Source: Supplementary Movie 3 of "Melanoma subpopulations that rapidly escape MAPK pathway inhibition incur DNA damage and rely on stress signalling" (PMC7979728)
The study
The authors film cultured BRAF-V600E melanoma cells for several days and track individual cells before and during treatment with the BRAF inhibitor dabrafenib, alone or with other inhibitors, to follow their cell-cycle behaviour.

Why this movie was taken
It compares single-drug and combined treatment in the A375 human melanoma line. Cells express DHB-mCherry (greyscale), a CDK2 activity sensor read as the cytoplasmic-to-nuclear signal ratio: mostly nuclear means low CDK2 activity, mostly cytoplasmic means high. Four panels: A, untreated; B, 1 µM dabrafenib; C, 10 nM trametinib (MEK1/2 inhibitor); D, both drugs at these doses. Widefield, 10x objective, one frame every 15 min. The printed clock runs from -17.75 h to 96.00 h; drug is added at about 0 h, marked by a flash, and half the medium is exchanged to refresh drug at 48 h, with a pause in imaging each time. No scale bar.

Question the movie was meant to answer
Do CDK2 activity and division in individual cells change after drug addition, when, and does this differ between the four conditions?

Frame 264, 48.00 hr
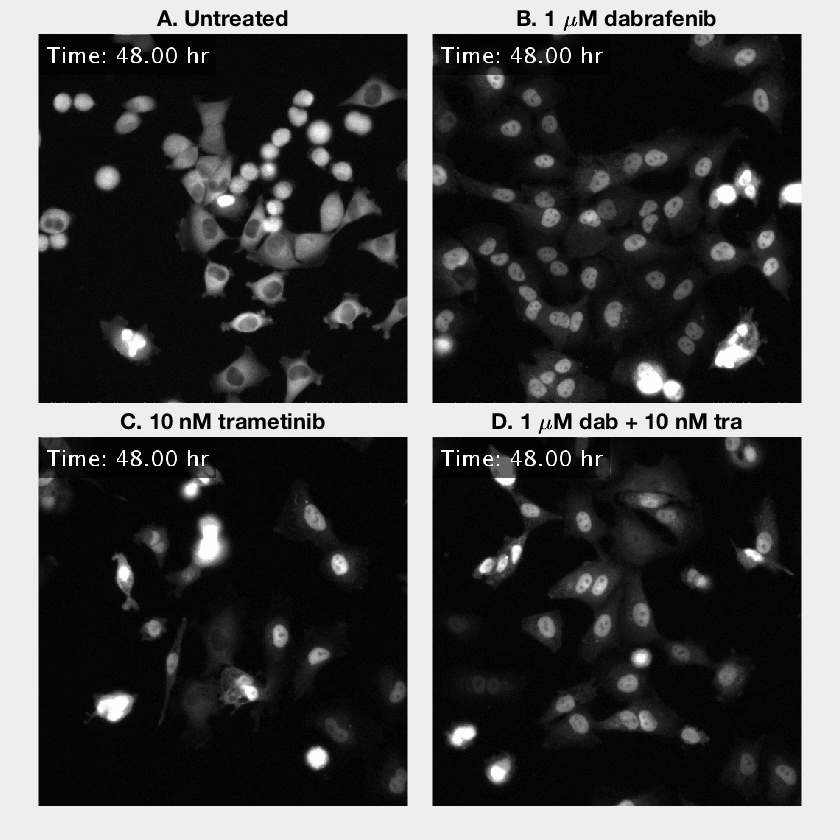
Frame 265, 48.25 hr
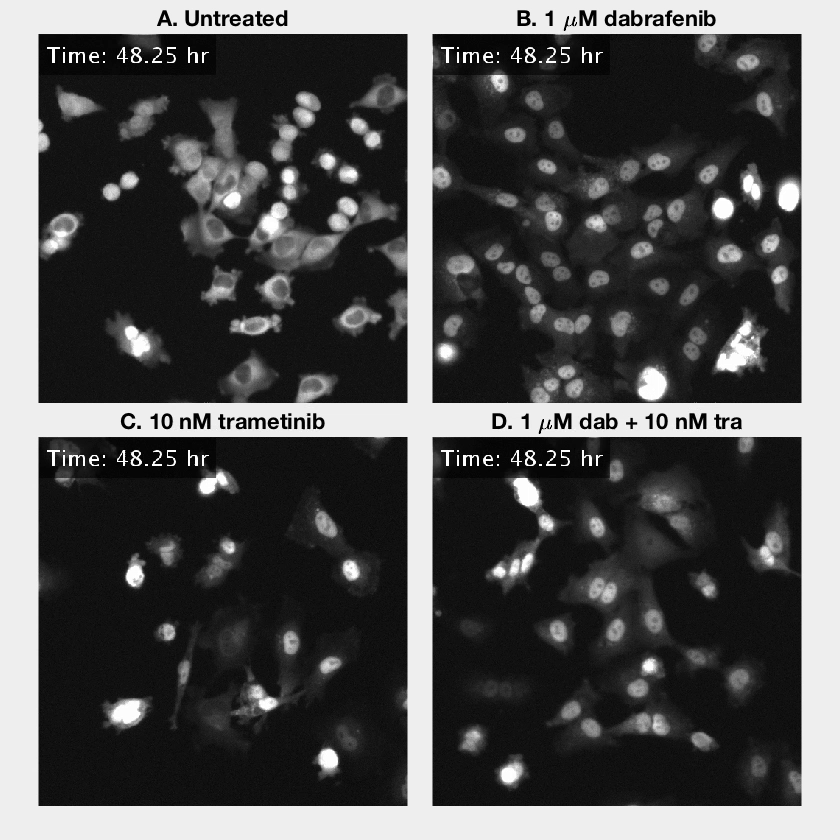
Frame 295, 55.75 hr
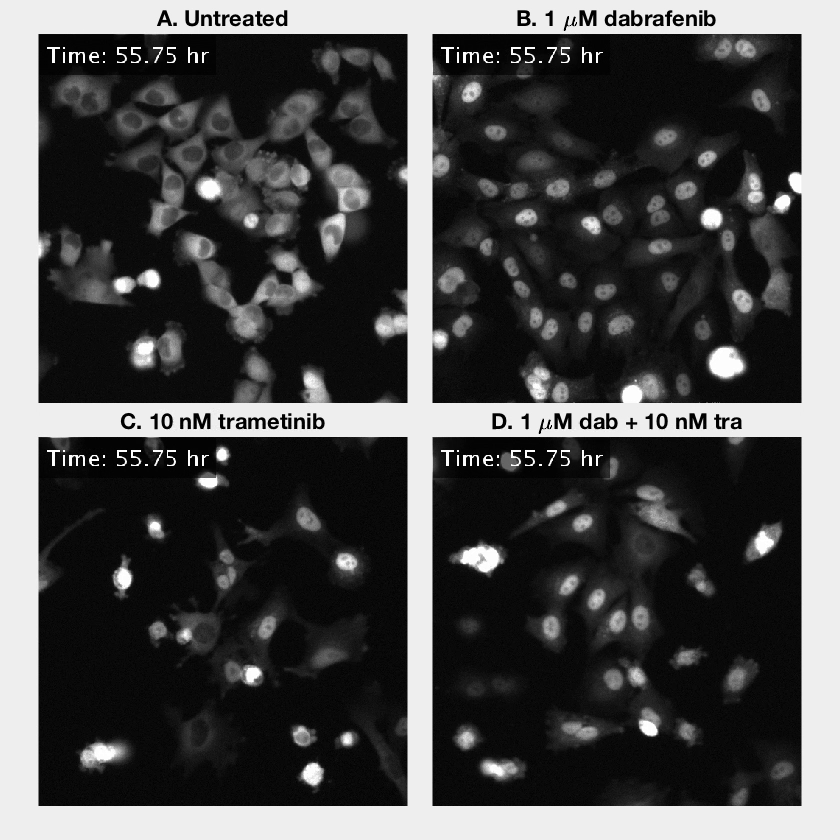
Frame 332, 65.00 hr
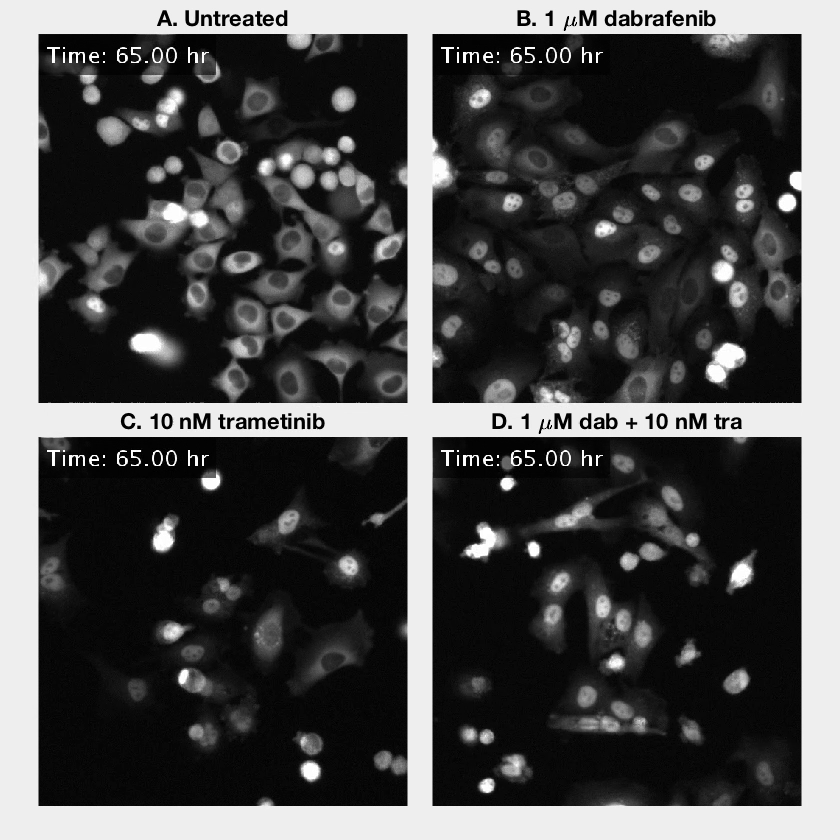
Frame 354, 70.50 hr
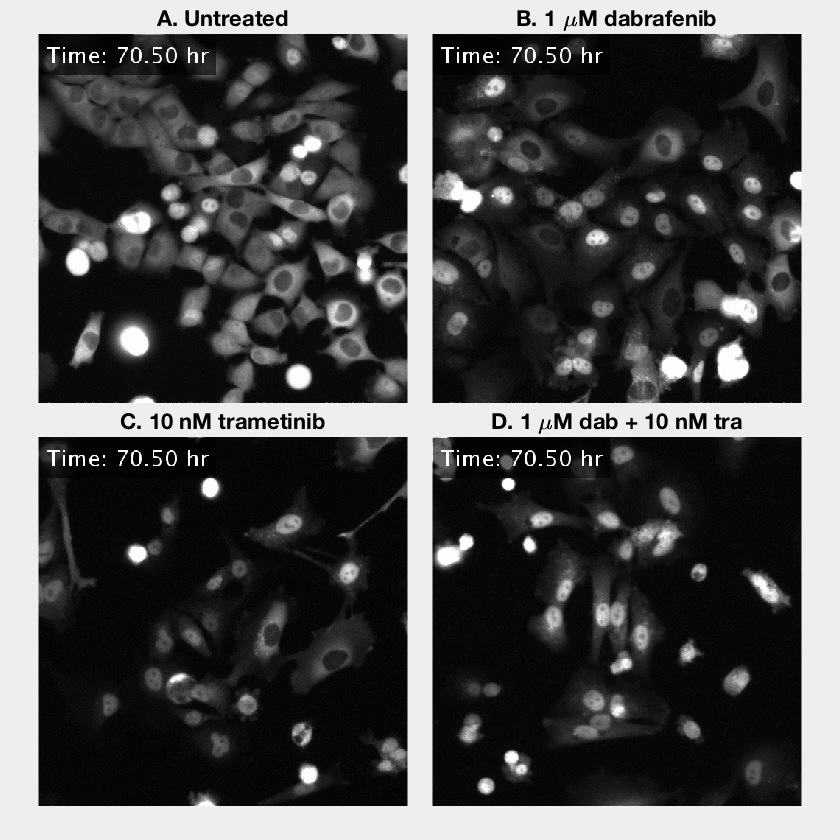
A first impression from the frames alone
Cells that regain CDK2 activity under drug are mostly the large, flat, dim ones. Seen: the roughly eight dabrafenib cells with dark nuclei near 65 h, the trametinib cells that divide at 44.5, 75.5 and 84.25 h, and the combination exceptions are all large and faint. Compact, bright-nucleus neighbours mostly stay low. Established: growth without division can dilute Rb, and a sensor that is itself a CDK2 substrate could burden the cycle when highly expressed. Inference: size (Rb dilution), low sensor load, or stronger spreading and adhesion signalling may favour escape. A mundane alternative is that cytoplasmic sensor in a thin cell simply looks dim, so dimness would be a result of escape and flatness.

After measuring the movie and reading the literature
Under dabrafenib, cells look large and dim after escaping
In one field of dabrafenib-treated melanoma cells, the 9 measured cells that restarted their cycle looked broad and dim, but 14 such cells traced back to their arrest were not detectably larger than 22 arrested neighbours, so the look came with restarting; a small effect of low sensor level is not excluded.

What could not be tested comes first: the movie has no volume marker, Rb stain or sorting by sensor level, so no cause is established. The claim covers one dabrafenib field.

Under dabrafenib most A375 cells settle into a CDK2-low arrest with bright nuclei, and some restart. The reader noticed that restarted cells are mostly broad and dim. As a snapshot this holds: at 72 h, 9 dark-nucleus cells cover more area than 22 arrested neighbours (2338 vs 1545 px) at half the peak brightness. Their total sensor is not lower.

The test that matters is before escape. All 14 escapees traced to 48 h then had bright nuclei. Against 22 cells that stayed low to 75 h, nuclear area (235 vs 240 px) and intensity (85 vs 97) show no detectable difference, nor does spread area. At 6 of 6 times from 38 to 48 h the tendency is towards smaller escapee nuclei. By 72 h, 9 of 9 compared cells had gained integrated signal and 8 of 9 had gained area. The likely reading, inferred, is redistribution of sensor into a thin cytoplasm, plus growth and spreading during the cycle.

Several measurements lean towards lower sensor in future escapees: dimmer cytoplasm at 48 h (p=0.013; p=0.14 in a stricter subset) and a lower aligned nuclear sensor percentile (0.29, p=0.02, 12 of 14, the two brightest missing). Nuclear sensor with all 14 shows no difference (p about 0.6), a bright pair escapes, and dim cell 60 stays arrested to about 87 h. A weak sensor-load effect is therefore neither shown nor excluded.

Other panels are mixed. Under trametinib, 1 of 3 dividers went from bright nucleus to broad and back to bright daughters; 2 of 3 were already flat and faint. No combination exception was traced. By eye, one marked escapee in Movie 2 and one WM278 cell in Movie 4 repeat the bright-then-broad sequence.

Fig. 3, which shows this experiment, plots heatmaps and pRb only; Supplementary Fig. 2 tests phase and slow cycling; Figs 4-6 and 8 stay unopened. The nearest paper opened, PMC5567331, found larger quiescent fibroblasts can exit more readily; this field shows no such advantage. Verdict: size as a predictor is not supported here, and the striking look is mainly a readout of being in cycle. Low interest.

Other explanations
(1) Large size / Rb dilution favours escape, about 8%. Needs volume and Rb: not available. For: larger at 72 h; 2 of 3 trametinib dividers flat beforehand. Against: nuclear area AUC below 0.5 at 6 of 6 times, spread area AUC 0.53, aligned area percentile 0.34.
(2) Low sensor load permits escape, about 15%. For: aligned nuclear integrated percentile 0.29, p=0.02, n=12; dim pairs 43/44 and 48/49 both escape; whole-cell integrated AUC 0.38, p=0.21. Against: nuclear measures p=0.59-0.66 with all 14; bright pair 36/45 escapes and is missing from the aligned test; dim cell 60 stays low to about 87 h; the 84.25 h trametinib divider is bright.
(3) Spreading or adhesion signalling, about 5%. No adhesion readout. Against: pre-escape spread area (p=0.80) and neighbour spacing (p=0.61) equal. Flat trametinib cells keep it open.
(4) Focus or display artefact, about 2%. Same-frame comparisons and total signal not lower; clipping is confined to a few percent of pixels.

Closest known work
PMC7979728 (source, passages opened): same cells; credits MAPK reactivation and ATF4, no size analysis in passages read. PMC5567331 (passages opened), nearest: larger quiescent rat fibroblasts can exit serum-starvation quiescence more readily, depending on conditions; same question, different arrest, and no size advantage seen here. PMC9452963 (passages opened): RB dilution in mouse liver, citing human cells; mechanism only. PMC2883709 (abstract only): minor melanoma population cycles under BRAF inhibition. Left as new: only a small one-field null for size in drug-arrested melanoma cells, not a positive finding.

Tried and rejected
First segmentation gave smaller, less intense escapee nuclei (p=0.005, 0.012), but touching nuclei were merged among non-escapees; with splitting the 48 h difference vanished, though splitting left a few fragments (31, 35). Gradient-watershed cell outlines stopped at the nucleus and were dropped. Cells 30 and 32 escaped after 75 h: held out at 48 h in a check, counted as not-yet-escaped in a check. Some forward tracks jumped between touching nuclei (31 to 30, 35 to 34, 55/56/52), so a few arrested fates are uncertain. Escapee e11, at the bottom edge by a saturated rounded cell, was excluded from all tests. The non-escaped group was judged by eye on montages.

